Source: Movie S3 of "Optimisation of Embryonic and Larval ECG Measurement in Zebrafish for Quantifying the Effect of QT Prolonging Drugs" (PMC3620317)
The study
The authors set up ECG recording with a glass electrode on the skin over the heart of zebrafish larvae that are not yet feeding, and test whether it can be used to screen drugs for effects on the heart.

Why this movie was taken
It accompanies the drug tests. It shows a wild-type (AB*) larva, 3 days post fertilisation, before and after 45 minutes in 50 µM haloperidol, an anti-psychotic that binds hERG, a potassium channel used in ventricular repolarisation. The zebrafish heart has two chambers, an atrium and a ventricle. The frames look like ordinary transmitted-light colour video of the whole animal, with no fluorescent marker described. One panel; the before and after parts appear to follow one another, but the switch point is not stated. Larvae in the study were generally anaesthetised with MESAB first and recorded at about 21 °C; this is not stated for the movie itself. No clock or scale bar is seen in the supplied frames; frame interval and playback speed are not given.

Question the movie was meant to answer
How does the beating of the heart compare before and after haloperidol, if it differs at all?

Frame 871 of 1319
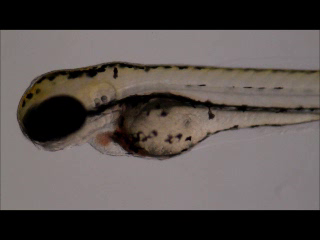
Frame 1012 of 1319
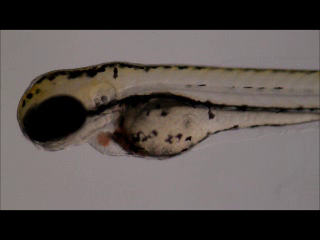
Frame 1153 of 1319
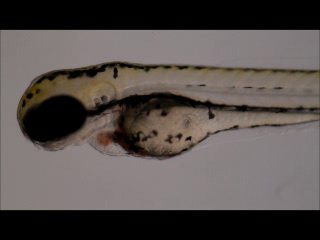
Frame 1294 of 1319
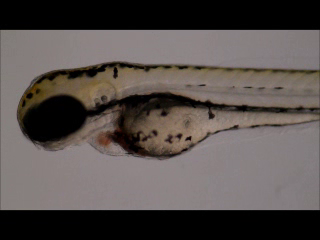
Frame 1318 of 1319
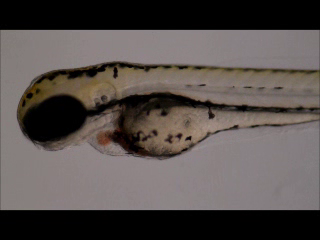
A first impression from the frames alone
The order of short and long gaps is opposite to what simple refractoriness from hERG block predicts. Contractions near frames 928, 955, 1015, 1042, 1105, 1135, 1195, 1225 and 1288 give gaps of 27, 60, 27, 63, 30, 60, 30 and 63. A short gap always follows the long rest, and a long gap always follows the short one. Action potentials usually lengthen after a long rest, and hERG block usually exaggerates this. The first beat of a pair should then leave the ventricle refractory longest, yet the next response comes soonest after it. The long gap is also at least twice the short gap, whereas classic 3:2 Wenckebach block gives a pause shorter than twice the short gap. The summary's likely reading, ventricular muscle still refractory at many atrial impulses, therefore needs something extra. Options are conduction fatigue in the atrioventricular canal that builds over two beats, a pause-dependent triggered second beat, or a pausing pacemaker. The two numerical arguments are mine and assume timing good to about 3 frames.

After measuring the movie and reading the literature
Drugged fish hearts beat in pairs, then pause
In one filmed young fish per drug, three heart-affecting drugs each turned a steady ventricle beat into pairs of beats separated by a longer rest, and no movement of the upper chamber could be detected in almost any of the rests, although that chamber is poorly visible.

What cannot be tested comes first. These files carry no ECG, and the atrium under drug is masked by pigment and pooled blood, so the cause of the rhythm remains inference. There is one larva per drug, and the blebbistatin movie could not be scored as a control.

What is seen is clear. Before haloperidol the ventricle beats every 15.3 frames (28 gaps, SD 0.49). Afterwards all nine listed contractions are present, with a short gap followed by a long one in 4 of 4 cycles: means 27.7 and 62.4 frames. The excess over a factor of two, 7 +/- 2 frames, rests on four pairs sampled every third frame and shrinks to 4.5 with peak frames. Drift is negligible. The 90-frame compression refresh resembles the pair cycle, but sister movies with the same refresh cycle at 55 and 61 frames.

Pimozide shows pairing in 7 of 7 cycles (20.4/35.1) and terfenadine in 6 of 6 (26.7/34.6); neither exceeds a factor of two. None of the three shows such pairing before drug.

The reader argues that ventricular refractoriness alone predicts the opposite order. That is reasonable, but assumes a steady atrium, and an AV canal that recovers in the rest and then tires gives this order routinely. In 17 of 18 long gaps across the three drugs, atrial-edge motion stays within trunk noise, whereas beat-period motion is strong before drug. Pimozide provides the exception, one gap of seven. Either the atrium pauses as well or it cannot be seen; the haloperidol clips differ in pigment pattern, which weakens the comparison.

Contraction sequence is nearly the same for first and second beats in terfenadine and broadly so in pimozide. In haloperidol the match is poorer, 0.83 at the peak and 0.48 and 0.42 three frames either side, at coarse sampling, so a separate ventricular origin for the second beat is not excluded there. In 4 of 4 haloperidol pairs the rear ventricle brightens about 12 frames after the first beat, and never after the second; filling, blood settling or partial contraction could each do this.

The paper reports AV block, 2:1 for terfenadine and haloperidol, without pairing in the passages read, and ectopic irregularity with terfenadine (Fig. S7). The nearest paper opened on haloperidol lists 2:1 block; another has the ventricle contracted during missed beats, unlike these relaxed rests.

I conclude: a real, repeated observation, a new case of known grouped beating. Failing supraventricular drive or conduction leads (40%), hidden-atrium block follows (33%).

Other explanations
1. AV block with an atrium that beats but is hidden or barely contracts (33%). For: authors' statement of AV block; haloperidol's cycle is 5.9 pre-drug periods, so 2:1 alternating with 4:1 is arithmetically possible. Against: the visible atrial/yolk edge moves at each ventricular beat yet is still in the rests. 
2. Pause-dependent triggered second beat (14%). For: hERG block; steady short coupling in haloperidol (SD 1.3) and pimozide (1.2); the step at +12 frames after first beats, 4 of 4; haloperidol's imperfect beat match; Fig. S7 'ectopic beats' under terfenadine. Against: matching sequence in terfenadine; terfenadine's short gap is the more variable one (SD 2.6 against 0.8). 
3. Escape beat followed by a captured or echo beat (10%). For: the step precedes only second beats in haloperidol; terfenadine's long gap is steadier. Against: pimozide's whole cycle (SD 0.93) is steadier than either part on average (1.23, 0.98) and gaps correlate negatively (-0.67, n=7). 
4. Video artefact (3%): see checks above. 
The reader's case against simple ventricular refractoriness stands as reasoning, but needs a steady atrium and normal restitution, neither measured.

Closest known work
Nearest on the same drug: PMC7844309 (opened), a review whose table lists 2:1 block for larval haloperidol at 5 µM, ventricular failure at 10 µM and heart failure at 50 µM. Same drug and readout; no paired beats in passages seen. 
Nearest on mechanism: PMC8533351 (opened), terfenadine 24 h, 2:1 block with the ventricle staying contracted in the missed beat. Here the ventricle is relaxed and still in the rests. 
PMC5090966 (opened): ventricle skips every other atrial beat under terfenadine with miR-19b loss. 
PMC6243390 (opened): irregular beats and AV block with terfenadine; no pair pattern seen. 
PMC10531093 (opened): cathinones and cocaine; 2:1 block and irregularity index. 
PMC8533103 (opened): video rhythm method, nothing relevant returned. 
PMC11604727 (search opening only): grouped beating, described by Luciani, later called Wenckebach. 
PMC12383424 (search opening only): haloperidol developmental toxicity. 
Left as new: the measured short-long pairing in these three movies and the lack of detectable atrial motion in the rests. Paywalled zebrafish hERG papers were not readable.

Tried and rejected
Searched the rests for atrial beats by first- and second-beat averaging, variance maps, principal components, pre-drug-period fitting and per-gap motion against trunk blocks: no convincing atrial signal. In pimozide the period fit was slightly above trunk (0.87 against 0.67) and one of seven gaps exceeded the highest trunk block. A slow undulation in one haloperidol component was near noise. Jumps near frames 988 and 1120 coincide with sub-pixel whole-body shifts. Blebbistatin as a negative control failed: beats were not scorable. QT or action-potential length cannot be read from video.

